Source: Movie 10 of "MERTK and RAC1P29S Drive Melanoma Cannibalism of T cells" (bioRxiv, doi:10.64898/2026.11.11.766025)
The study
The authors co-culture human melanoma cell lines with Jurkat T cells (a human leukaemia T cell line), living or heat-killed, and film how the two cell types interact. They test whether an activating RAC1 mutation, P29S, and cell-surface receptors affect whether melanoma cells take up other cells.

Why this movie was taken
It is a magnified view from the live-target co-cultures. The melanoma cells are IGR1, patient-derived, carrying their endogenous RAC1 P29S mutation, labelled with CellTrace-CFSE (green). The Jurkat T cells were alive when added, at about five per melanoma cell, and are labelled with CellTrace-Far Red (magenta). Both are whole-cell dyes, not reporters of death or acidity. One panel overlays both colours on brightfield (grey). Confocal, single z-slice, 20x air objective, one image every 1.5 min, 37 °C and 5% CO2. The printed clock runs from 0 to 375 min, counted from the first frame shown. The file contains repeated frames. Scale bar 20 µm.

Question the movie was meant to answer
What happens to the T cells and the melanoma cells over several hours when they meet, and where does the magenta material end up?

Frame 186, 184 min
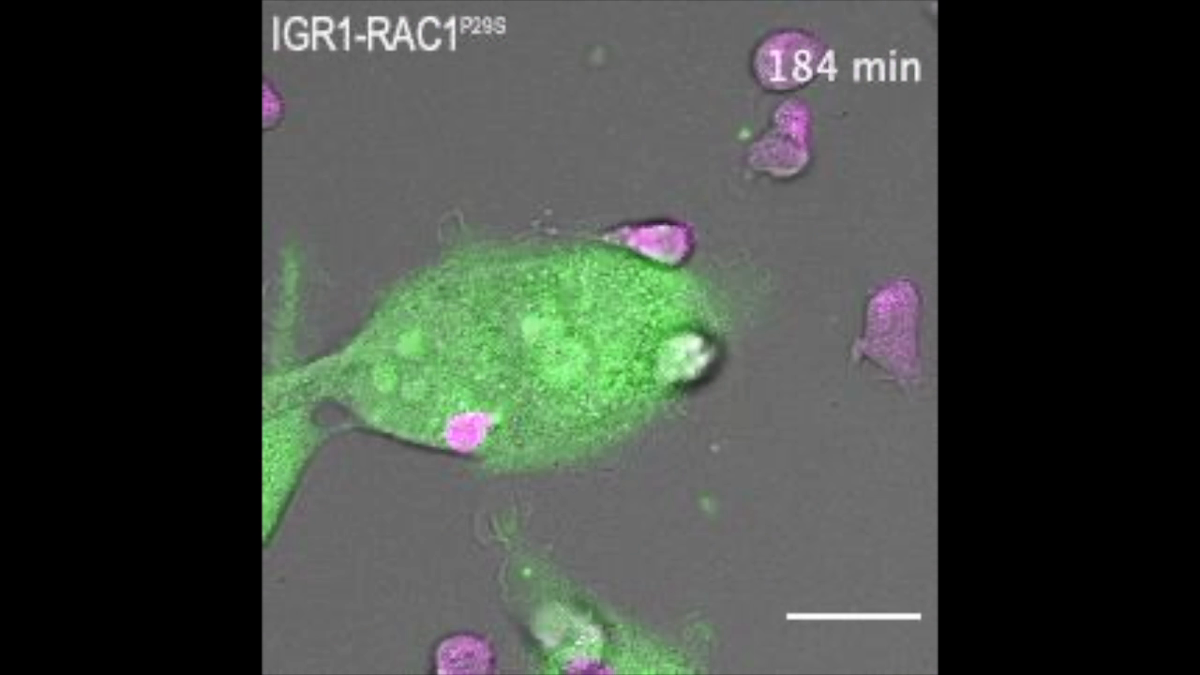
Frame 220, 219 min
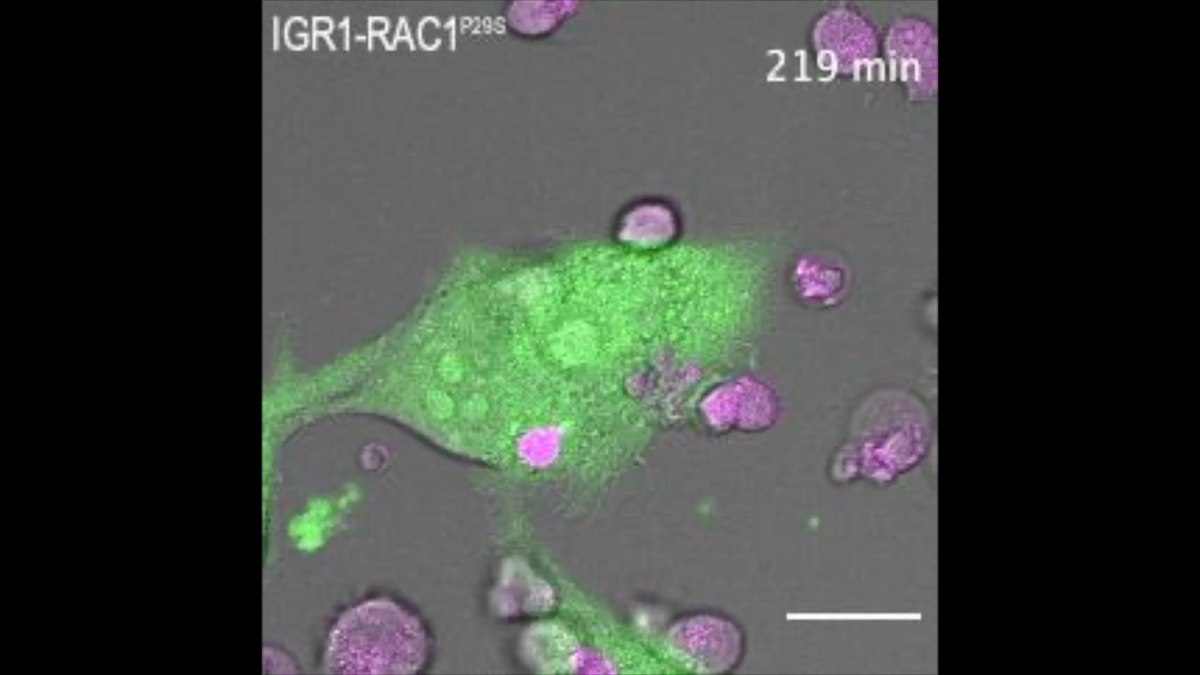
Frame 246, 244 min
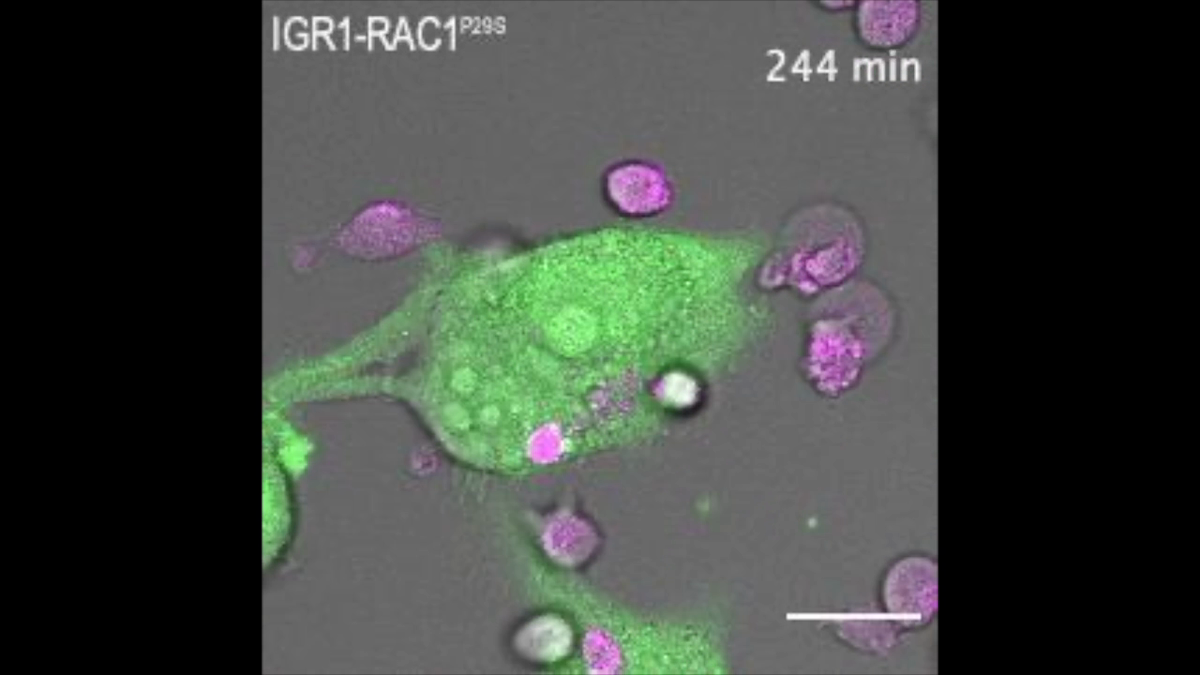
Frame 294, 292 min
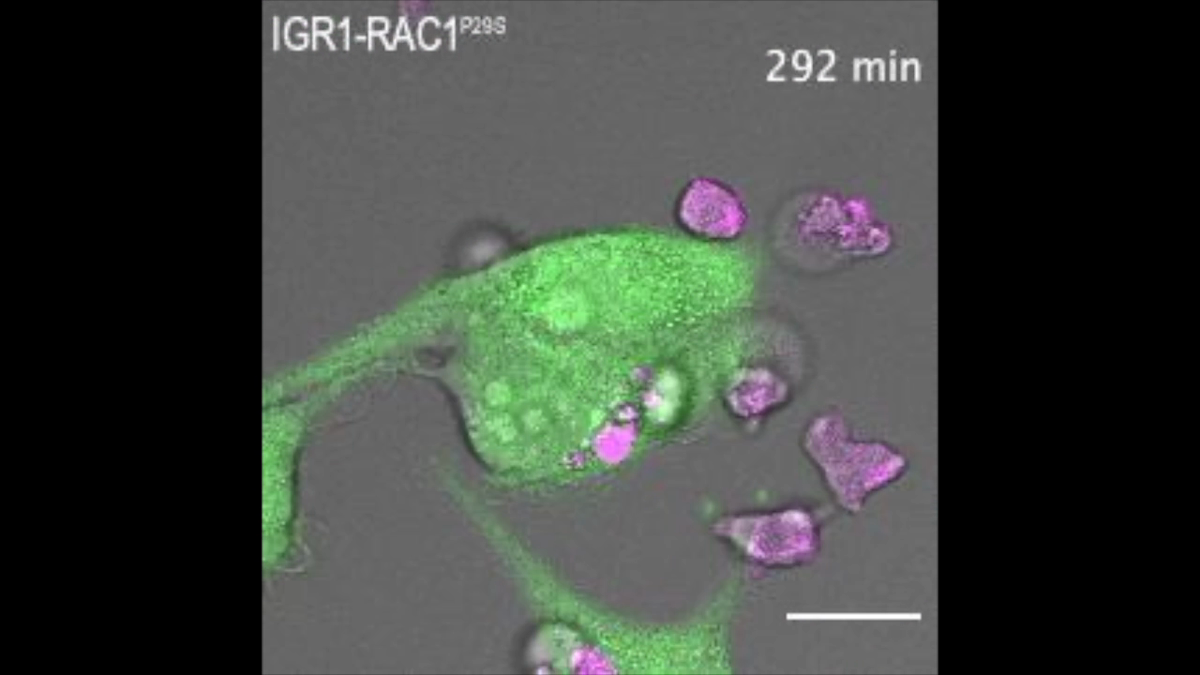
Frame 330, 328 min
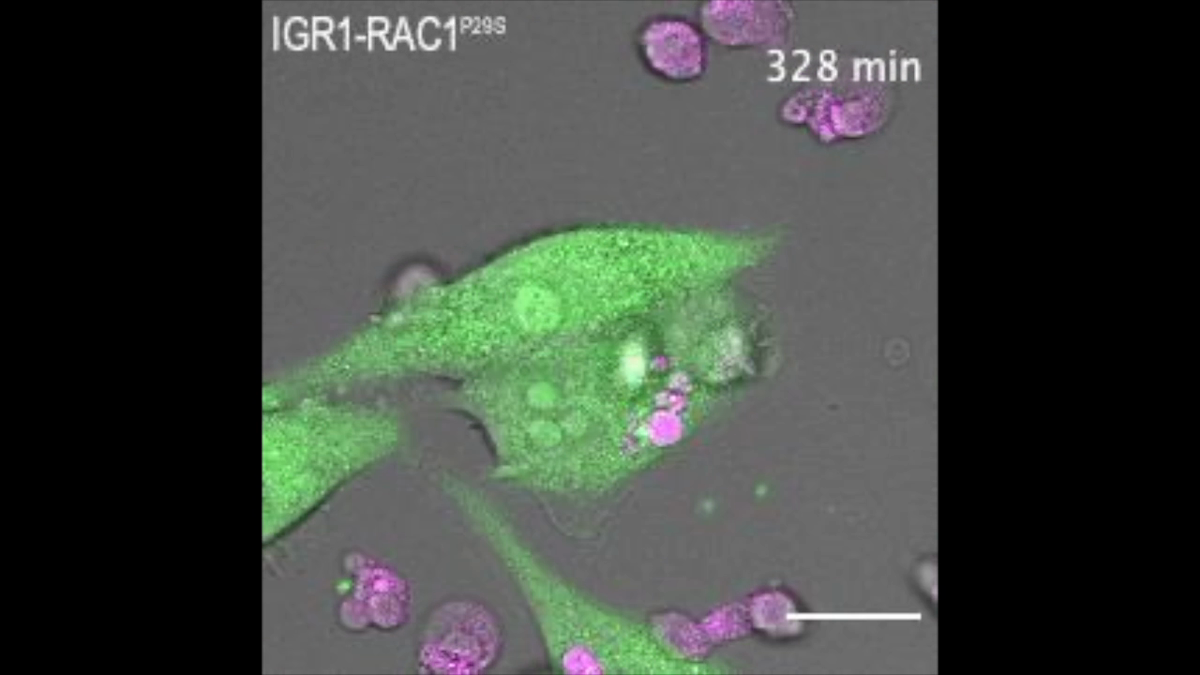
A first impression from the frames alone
The cell that holds the T cell is apparently not the cell that eats it; the neighbour already carrying cargo does. Seen: the tip at first belongs to the single-nucleolus cell, which holds the T cell for over 2 h with no Far Red inside. The three-nucleolus cell, which already carries the bright mass, moves up beneath or beside it. Once the two separate visibly (about 256-292 min), the Far Red chain, the drifting fragment and the later oval all lie in that second cell. Inference: appetite may differ between genetically similar cells, or earlier feeding may prime more uptake; one cell may capture while another consumes. The overlap at 200-245 min makes ownership at entry uncertain.

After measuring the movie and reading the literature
T-cell debris ends up in the neighbour cell
In the one movie used to show a melanoma cell killing and then eating a T cell, the T cell is held and dies on one melanoma cell, but its first fragments end up in a second melanoma cell that had slid under the first; the moment of entry itself is hidden by the overlap.

First, what is missing: the movie is one slice, the two melanoma cells overlap when the fragments enter, and no test here shows whose membrane closed round them. Uptake per cell against chance could not be measured. Everything below rests on 1 event in 1 pair of cells.

The authors offer this as a T cell that dies in contact with a melanoma cell and is then eaten. Two melanoma cells are present. A is bright with one nucleolus; B is dimmer, has three or four, and carries a Far Red mass beforehand. CFSE stays apart (97-100 against 50-78, 7 of 7 frames) and a boundary appears later.

The T cell is pressed on A from about 82 min and blebs by 176-184 min. Meanwhile B moves up. A's lower-right edge is 16-17.5 px wide before frame 170 and 34-41 px at frames 200-214 at 50-70 degrees; nearer the T cell the dim layer spreads at about frames 205-215. Fragments appear in that fringe at frames 214-222. As B slides about 27 µm past A, they stay with B's old mass. A's core shows no Far Red in 24 of 24 frames.

Against this: the comparison edge was itself 31.5 px wide at frames 100-140; the width at 30 degrees went 19, 26, 23 px; a profile at frame 198 lacks the shoulder; CFSE beside the fragments does not name the owner, and the core mask would miss the overlap. The large drifting body is above focus and its link to the late oval is unproven. I put about 78% on B having taken up the first fragments.

Why B is untested. It was there with a membrane sheet when fragments came loose, which is enough. Priming by feeding is not shown: Movie 8 has a loaded cell taking in more beside an empty neighbour, but it is one selected clip. A split between holder and eater was seen in 0 of 5 other movies, mostly only sampled.

Figure S2B shows this event, ends before the cells part, and assigns death and engulfment to "that melanoma cell". For this example, the movie does not support one cell doing both. It says nothing against the paper's measured effect of RAC1 P29S, and does not show what killed the T cell. Figure S3 and the Methods remain unread. Six searches, mostly read as abstracts, found no report of one tumour cell holding and another eating. Two-colour melanoma cells with z-stacks would decide.

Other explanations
(a) A took up the fragments at its rim and passed them on, or they lay between the cells first. FOR: overlap at frames 214-245, owner not resolved. AGAINST: entry site is in the dim fringe outside A's core, none seen in the core. About 10%.
(b) Fragments lie on B's surface, not inside. FOR: 20x single slice; the large body is above focus. AGAINST: small fragments are in focus within green, leave CFSE holes and cluster with B's older mass. About 10%.
(c) One binucleate or fused cell. AGAINST: lasting CFSE difference and a boundary. About 2%.
(d) Why B: appetite or priming by earlier feeding, a rival to plain access and not to the uptake itself. FOR: B starts loaded; in Movie 8 one cell with two bodies takes in at least two more while the neighbour shows none; Movie 3 has multiply loaded cells beside empty ones (by eye, uncounted). AGAINST: one pair, selected clips, unequal access, contact time not corrected. About 12-15%. The test it needs, uptake per cell against chance, could not be run.

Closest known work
Nearest: the source preprint 10.64898/2026.11.11.766025 (opened in passages): same event, assigned to one melanoma cell. What is left as new is only the reassignment: in this event the cell that held the T cell is not the one that ends up with the fragments.
PMC5380344 (opened in passages): Rac1/RhoA balance in the phagocytic cup and appetite. Same: Rac1 and uptake control. Differs: no two cells sharing one target in the passages read.
Abstract openings only: PMC4912690, corpse uptake primes Drosophila macrophages for inflammatory responses, professional phagocytes; PMC9632905, live imaging of engulfment by senescent tumour cells; PMC10453162 and PMC8325834, uptake by melanoma lines and of leukocytes, by counts; PMC13522565, clearance by zebrafish epithelium.
Lead from memory, untested: cooperative phagocytosis between neighbouring epithelial cells in early zebrafish embryos. If it holds, the general idea of neighbours sharing or contesting a corpse is already known.

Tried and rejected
Uptake per cell against Poisson in Movies 3, 6 and 11: could not be run, since cell borders are not resolved in one slice and fragments of one meal cluster. CFSE beside the fragments as owner label: undecided. Matching Movie 10 to wide-field Movie 6: correlations about 0.6 at inconsistent places, no match; the Movie 11 test failed with an error. Positive control for Far Red in the A mask, and the RAC1 WT movies: not run, call limit reached.

